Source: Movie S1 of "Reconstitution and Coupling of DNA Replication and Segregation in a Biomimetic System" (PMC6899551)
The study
The authors rebuild DNA-handling machinery from purified parts, outside cells, as modules for a minimal synthetic cell. One module is the ParMRC system of the E. coli plasmid R1: parC (a DNA site), ParR (a protein that binds parC) and ParM (an actin-like ATPase that forms filaments).

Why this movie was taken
It is part of the basic description of the rebuilt ParMRC system. No cells are present. Streptavidin beads of 300-350 nm carrying Cy3-labelled parC DNA are mixed with 5 µM ParM (30% labelled with Alexa488), 250 nM unlabelled ParR, methyl cellulose and 10 mM ATP, between glass slide and coverslip. Widefield fluorescence, single panel. Only green is seen, taken to be Alexa488-ParM (channel not stated for this movie); the bead label is not shown separately. 20 s per frame, 40 frames, about 13 min; time since ATP addition is not given. Scale bar 10 µm.

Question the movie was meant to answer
How does the ParM signal at parC-coated beads change over time, and do the beads' positions change?

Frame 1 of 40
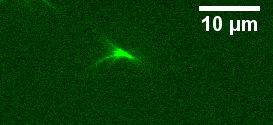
ParM, an actin-like ATPase, has already polymerised around what is probably a small group of parC-coated beads. In plasmid R1, ParR binds the parC repeats and the complex caps one end of the ParM filament, favouring subunit addition there (PMC3794156). From other work, ATP-bound ParM nucleates spontaneously, but filaments lacking this protection undergo dynamic instability and collapse after hydrolysis. Filaments that pair antiparallel, each held by a ParR-parC complex at one end, form a bipolar spindle that pushes plasmids apart. Here beads replace plasmids, methyl cellulose crowds filaments into bundles, and ATP fuels turnover. The experiment asks whether ParM builds up at beads and whether its growth moves them.

At this moment, ParM forms a dense, wedge-shaped core about 4 µm long, with fainter, tapering bundles splaying from it, one curving several micrometres to one side. The core is far larger than a single 300-350 nm bead, so it probably combines two or more beads with overlapping bundles, though with the bead label not shown their number and positions are inferred. Part of another bundle lies at the edge of the field. The even haze elsewhere fits unpolymerised ParM, plus out-of-focus light. Assembly is therefore under way, but a single frame cannot tell growth from steady turnover.

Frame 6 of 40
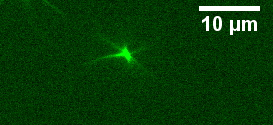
The ParM aster is reorganising rather than simply growing: bundles swing, straighten and fade while their common hub persists. Over about 100 s, ParM first draws into a brighter oblique bundle running through the core. It then gathers into a shorter, steeper hub about 2-3 µm long as the outer parts of that bundle fade. The curved side bundle straightens and stays attached, and a faint new arm appears on the opposite side of the hub.

The lasting focus fits filament ends held by ParR-parC on clustered beads, while the arms probably change through subunit addition, loss of unprotected filaments and sliding or zippering under crowding. Bundles tilting out of focus could produce some of the same fading and shortening. The brightest region shifts by roughly 1 µm, but bundle rearrangement could move it without moving the beads, so pushing is not yet shown. ParM has redistributed without a clear net gain.

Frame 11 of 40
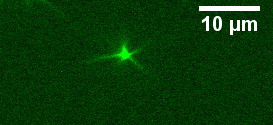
The ParM aster is trading filaments between arms while its hub holds its place. Over 100 s, the arm on the side facing the distant edge bundle fades out, and the long curved arm thins and dims but stays attached. Meanwhile, two arms on the opposite side become sharper and brighter. Photobleaching alone cannot explain gains and losses in the same aster, although bundles tilting through focus could contribute.

The hub's long axis gradually swings upright, then its lower end shortens into a compact body with a tapering spike above. Filaments probably pivot about the clustered beads and zipper together under crowding, while growth at ParR-parC and loss of unprotected filaments remodel the arms. Individual subunit exchange is not resolved.

The hub's centre moves less than about 0.5 µm, so no bead leaves or separates visibly. Arms pulling or pushing in several directions may balance, or the cluster may be stuck or entangled.

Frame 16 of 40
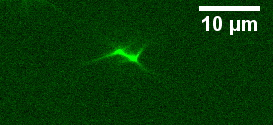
The ParM hub has come apart into two bright foci joined by a thick bundle, the first change in this movie that looks like spindle-style segregation. For about a minute the hub stays compact while its upper spike shortens and a brief lower arm appears. It then becomes two-lobed, and within the last 20 s the gap roughly doubles to about 2.6 µm, a few micrometres per minute, similar to plasmid R1 separation reported in cells.

The foci move in opposite directions from the old hub. One keeps the long side arm and the other keeps the two opposite arms, now a fork, so each probably holds its own anchored filaments. If each contains beads, antiparallel ParM filaments growing at ParR-parC could be pushing them apart, with the delay reflecting slow bundling or release from entanglement. But zippering or straining arms could also draw the hub apart, and with the beads unseen, ParM alone may have redistributed.

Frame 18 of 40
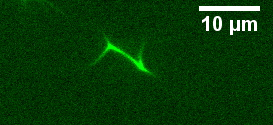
The two ParM foci keep moving apart as the bundle between them lengthens, which strengthens the spindle reading. Their separation goes from about 2.6 to 4.1 to 5.7 µm in 40 s, a little under 5 µm per minute, and each moves outward by a similar distance. The link stays continuous while it thins, so antiparallel filaments probably lengthen by adding subunits at ParR-parC, perhaps also sliding past each other, and the fuzzy filaments around the old hub fade or zipper in.

The side arms bear on what drives this. The long arm and the fork's backward-pointing branch swing as their bases move off, with their outer ends lagging, so neither seems to tow its focus. The link also bows slightly, as a bundle pushing against drag would. The fork's other branch lies ahead of its focus and shortens, however, so zippering along it could still pull. Bead segregation is now likely, but the beads themselves remain unseen.

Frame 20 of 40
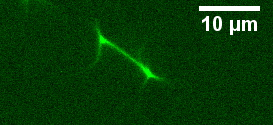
The two ParM foci keep separating at an almost steady pace, which is what sustained filament growth would produce. Their spacing goes from about 6 to 7.7 to 9.6 µm over 40 s, still roughly 5 µm per minute, and both move outward by similar amounts. The link stays unbroken but thins, dims along its middle and straightens. Antiparallel filaments probably elongate at ParR-parC, while sliding that reduces their overlap could explain the dimming.

The arms now argue more clearly against towing. The long arm swings backward and curves, its outer end nearly fixed, as if dragged through the viscous medium. The forward branch keeps its length, about 3 µm, and its tip advances with its focus, which weakens the earlier idea of zippering along it. The backward branch almost vanishes and a short new arm appears opposite it, so local remodelling continues.

The earlier bow was weak evidence for compression, since the link straightens without slowing. Bead movement remains inferred.

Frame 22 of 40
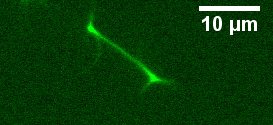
The ParM spindle keeps lengthening without slowing, but its two ends no longer move equally. Spacing goes from about 9.3 to 11.2 to 13 µm over 40 s, roughly 5.5 µm per minute. If end growth alone did this, each ParR-parC end would add about 20 subunits per second (taking the known rise near 2.4 nm per subunit, PMC3794156). That is plausible: ParM filaments in another reconstitution grew by about 27 subunits per second (PMC11164925).

The focus that carried the long arm advances about 2.6 µm, the other only about 1.3 µm. The long arm stays almost where it was and fades as its focus moves ahead, so it has probably let go and is depolymerising, while a spike remains on the focus's forward side. Shedding the long arm may lower drag at that end. The other focus still carries its forward arm, and the short new arm beside it lengthens and leans back, while the old backward branch is left behind as a faint stub. Unequal growth or movement of the whole spindle could also explain the difference.

The link remains continuous but dims further along its middle, as shrinking overlap or filament loss there would produce.

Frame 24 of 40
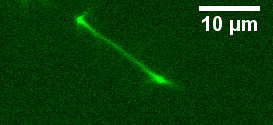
The ParM spindle is still elongating while it sheds side filaments, so more of its ParM lies along one axis. The foci go from about 13 to 14.7 to 16.2 µm apart over 40 s, roughly 5 µm per minute. The difference from the previous 40 s is too small to show that subunits or ATP are running short.

The detached remnant of the long arm disappears, as expected if those filaments lost ParR-parC protection and depolymerised. The spike on that focus swings to trail behind as the focus advances, so it looks dragged, which again argues against towing. At the other focus the backward-leaning side arm fades and the forward arm swings nearly into line with the link, perhaps by zippering or viscous alignment.

The advance remains unequal, about 2.3 µm against 1.1 µm, so movement of the whole spindle or unequal growth is still possible. The link dims further but stays continuous: enough antiparallel overlap probably remains to transmit force, though the beads are still only inferred.

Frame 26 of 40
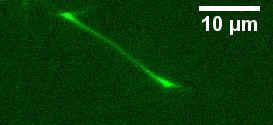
The ParM spindle lengthens at a pace that has barely changed, giving no sign of ParM or ATP running short. The foci go from about 16.2 to 18 to 19.6 µm apart over 40 s, roughly 5 µm per minute. A rate that barely changes as the spindle lengthens fits subunit addition at ParR-parC ends, which depends on free ParM rather than filament length. The spindle now far exceeds an E. coli cell, which would normally limit plasmid separation.

The focus with the trailing arm still advances further, about 2.2 against 1.2 µm. That arm is swept further back and fades, while a short spike appears ahead of the focus, probably newly nucleated or reoriented filaments. The other focus's forward arm no longer swings into line, which weakens the zippering idea.

The thinning link remains continuous but curves into a shallow S, which mild compression could produce, though drag or flow could too.

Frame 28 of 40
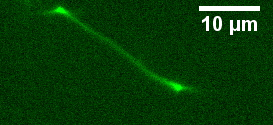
The ParM spindle keeps elongating at its steady pace, but the asymmetry between its ends has reversed, so neither end is consistently the faster one. The foci go from about 20 to 21.5 to 23 µm apart over 40 s, roughly 5 µm per minute. The focus with the trailing arm now advances only about 1.4 µm, against 1.9 µm for the other. This weakens the earlier suggestion that shedding filaments gave that focus a lasting advantage; drift of the whole spindle or fluctuating growth or drag explains the switch better.

The trailing arm disappears while the spike ahead of the same focus extends to about 3 µm, so filaments are probably still being lost and gained there. That end slows as its leading arm lengthens, giving no sign of towing.

The link stays continuous but looks fainter and broader, from loosening filaments or slight defocus. Its S-curve eases and then returns, so compression is not clearly building up.

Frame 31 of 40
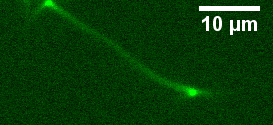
The ParM spindle keeps elongating by extending at its ends, while the older link between the foci holds almost the same track. The foci go from about 23 to nearly 28 µm apart over 60 s, a little under 5 µm per minute. This is within the earlier range, so ATP and free ParM are probably not limiting yet.

Both foci advance similarly, about 2.4 and 2.6 µm, each along the local direction of its bundle. Tip growth at ParR-parC would produce this, though antiparallel sliding along the same track could too. The focus that has kept its forward arm throughout follows a shallower course, so some of the S-curve may simply reflect its steering, which weakens compression as the explanation.

The other focus, now at the field's edge, advances as its recently extended leading spike swings sideways and fades toward filaments already lying there. This again looks like drag, not towing. The link dims and broadens but stays unbroken; filament loss, splaying or defocus could contribute. Bead transport remains inferred.

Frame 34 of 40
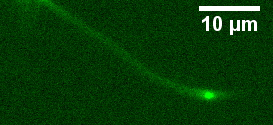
The ParM spindle keeps elongating at its steady pace and has now outgrown the field. The foci were nearly 31 µm apart as one reached the edge, after gaining about 1.5 µm per 20 s, or roughly 4.6 µm per minute. That focus has since crossed the edge. The link still runs unbroken to that edge, so the focus has probably moved out of view rather than disassembled, but total spindle length can no longer be measured.

The focus still in view advances about 0.9 µm every 20 s, without pauses, and its leading spike travels with it. Its course flattens further while the link behind keeps nearly the same track, which supports steering by the growing end over buckling from compression. Continued subunit addition at ParR-parC fits this regularity, although sliding remains possible.

The link looks fainter mainly because it spreads, reaching about 1.3 µm wide even close to the focus, while the ParM signal summed across it hardly changes. The bundle is therefore probably splaying or leaving the focal plane rather than losing many filaments. The focus stays bright, but it is saturated in the display and cannot exclude defocus.

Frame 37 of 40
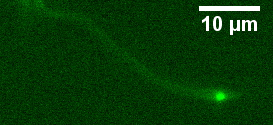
The ParM spindle now shows its first clear slowing at the visible end, just as the link bends sharply toward the hidden end. The focus advances about 0.8, 0.6 and then 0.5 µm per 20 s, compared with about 0.9 before. Meanwhile the formerly smooth link near the field's edge bows sideways by more than 1 µm in opposite directions along its length, mostly within the last 20 s, forming a kink, while the stretch near the focus mostly keeps its track.

A bundle still elongating against greater resistance would buckle like this, storing length as a bend rather than moving its ends. In another movie of the same reaction, links in a crowded network bow and loop as they lengthen. The hidden focus may have met an obstacle or other filaments: ParM has lain at that edge since the start. So the previous note's case against buckling no longer holds for this stretch, although flow or sideways movement of the hidden end could also bend it.

Depletion of free ParM or ATP could slow growth but would not by itself kink the link. The link keeps broadening, to about 1.5 µm or more, with only a modest drop in the ParM signal summed across it, so splaying or defocus explains most of its fainter look; a looser bundle would also bend more easily.

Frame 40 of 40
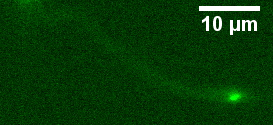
The ParM bundle's visible focus keeps moving outward and regains its pace, so the slowing was temporary: it advances about 0.7, 0.7 and then 0.9-1 µm per 20 s. This argues against ATP or free ParM running out.

The link's kink near the hidden end deepens into a sagging bend over about 40 s, as continued elongation against resistance there would produce. The whole link then becomes a broad, barely traceable band, about 2 µm or more wide. The ParM signal summed across this band stays close to its earlier level, so most filaments are probably still there, splayed apart or out of focus. Whether so loose a link still pushes on both ends cannot be told, and drift could add to the motion.

The focus keeps its leading spike and looks slightly elongated, which more than one bead or tilt could produce.

Overall, ParM reorganised from an aster into a spindle whose foci separated beyond 30 µm, consistent with bead segregation, although bead positions were never seen directly.

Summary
ParM uses ATP to polymerise. From other work, ParR bound to parC protects one filament end and favours growth there, and antiparallel filaments anchored at opposite ends push their cargo apart (PMC3794156). Here ParM began as an aster, probably around clustered beads. For about 5 min its arms swung, appeared and vanished while the hub stayed nearly in place, as expected from filament turnover and crowding-driven bundling. At 5 min (frame 16) the hub split into two foci joined by a bundle. They separated to about 16 µm by 7 min 40 s and 28 µm by 10 min, averaging 5 µm per minute, while most side arms trailed or disappeared. The foci were nearly 31 µm apart when one left the field. At about 12 min the link kinked and the visible focus slowed briefly, probably because elongation met resistance. The link then became a broad, faint band, while the remaining focus kept moving outward until 13 min.

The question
The movie answers this partly. The change in ParM is clear: an aster with shifting arms (frames 1-15) becomes two foci (frame 16), then a steadily lengthening spindle (frames 18-34), whose link first dims, then spreads until it is barely traceable by frame 40 while the visible focus stays bright. The foci move in opposite directions at a nearly constant rate, and trailing arms argue against towing, so growing ParM probably pushes the beads apart. The authors describe the movie as two beads segregated by a bipolar spindle, which fits the two foci. But bead label is not shown, so bead positions are inferred. With one spindle and no controls lacking ParR, parC or ATP, the movie cannot prove that those components cause the movement, nor separate end growth from sliding.

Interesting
1. The aster persists for at least 5 min, then splits suddenly. Antiparallel pairing or release from bead entanglement may be the limiting step. The delay is clear; its cause is a guess. Image beads and ParM together across many clusters, varying bead clustering and methyl cellulose.

2. The ParM signal summed across the middle of the link falls about threefold between frames 18 and 28, while separation barely slows; after that it changes much less while the link widens from about 0.8 to 2 µm or more. Speed may therefore depend on subunit addition at the ends rather than filament number, and the late fading is mostly splaying or defocus. Bleaching is probably minor, since the background haze hardly changes. I am moderately confident. Photobleach marks in the link: marks left behind by advancing foci indicate end growth; splitting marks indicate sliding. Take focal stacks to separate splaying from defocus.

3. The visible focus steers along a curve, and the link later kinks as it slows, then it regains speed. The bundle may buckle under load and keep growing; in the authors' movie of a crowded bead network, links also bow and loop as they lengthen. Confidence is modest because flow and the hidden end could contribute. Use a wider field, tracer beads for flow, and barriers or an optical trap to apply known resistance.

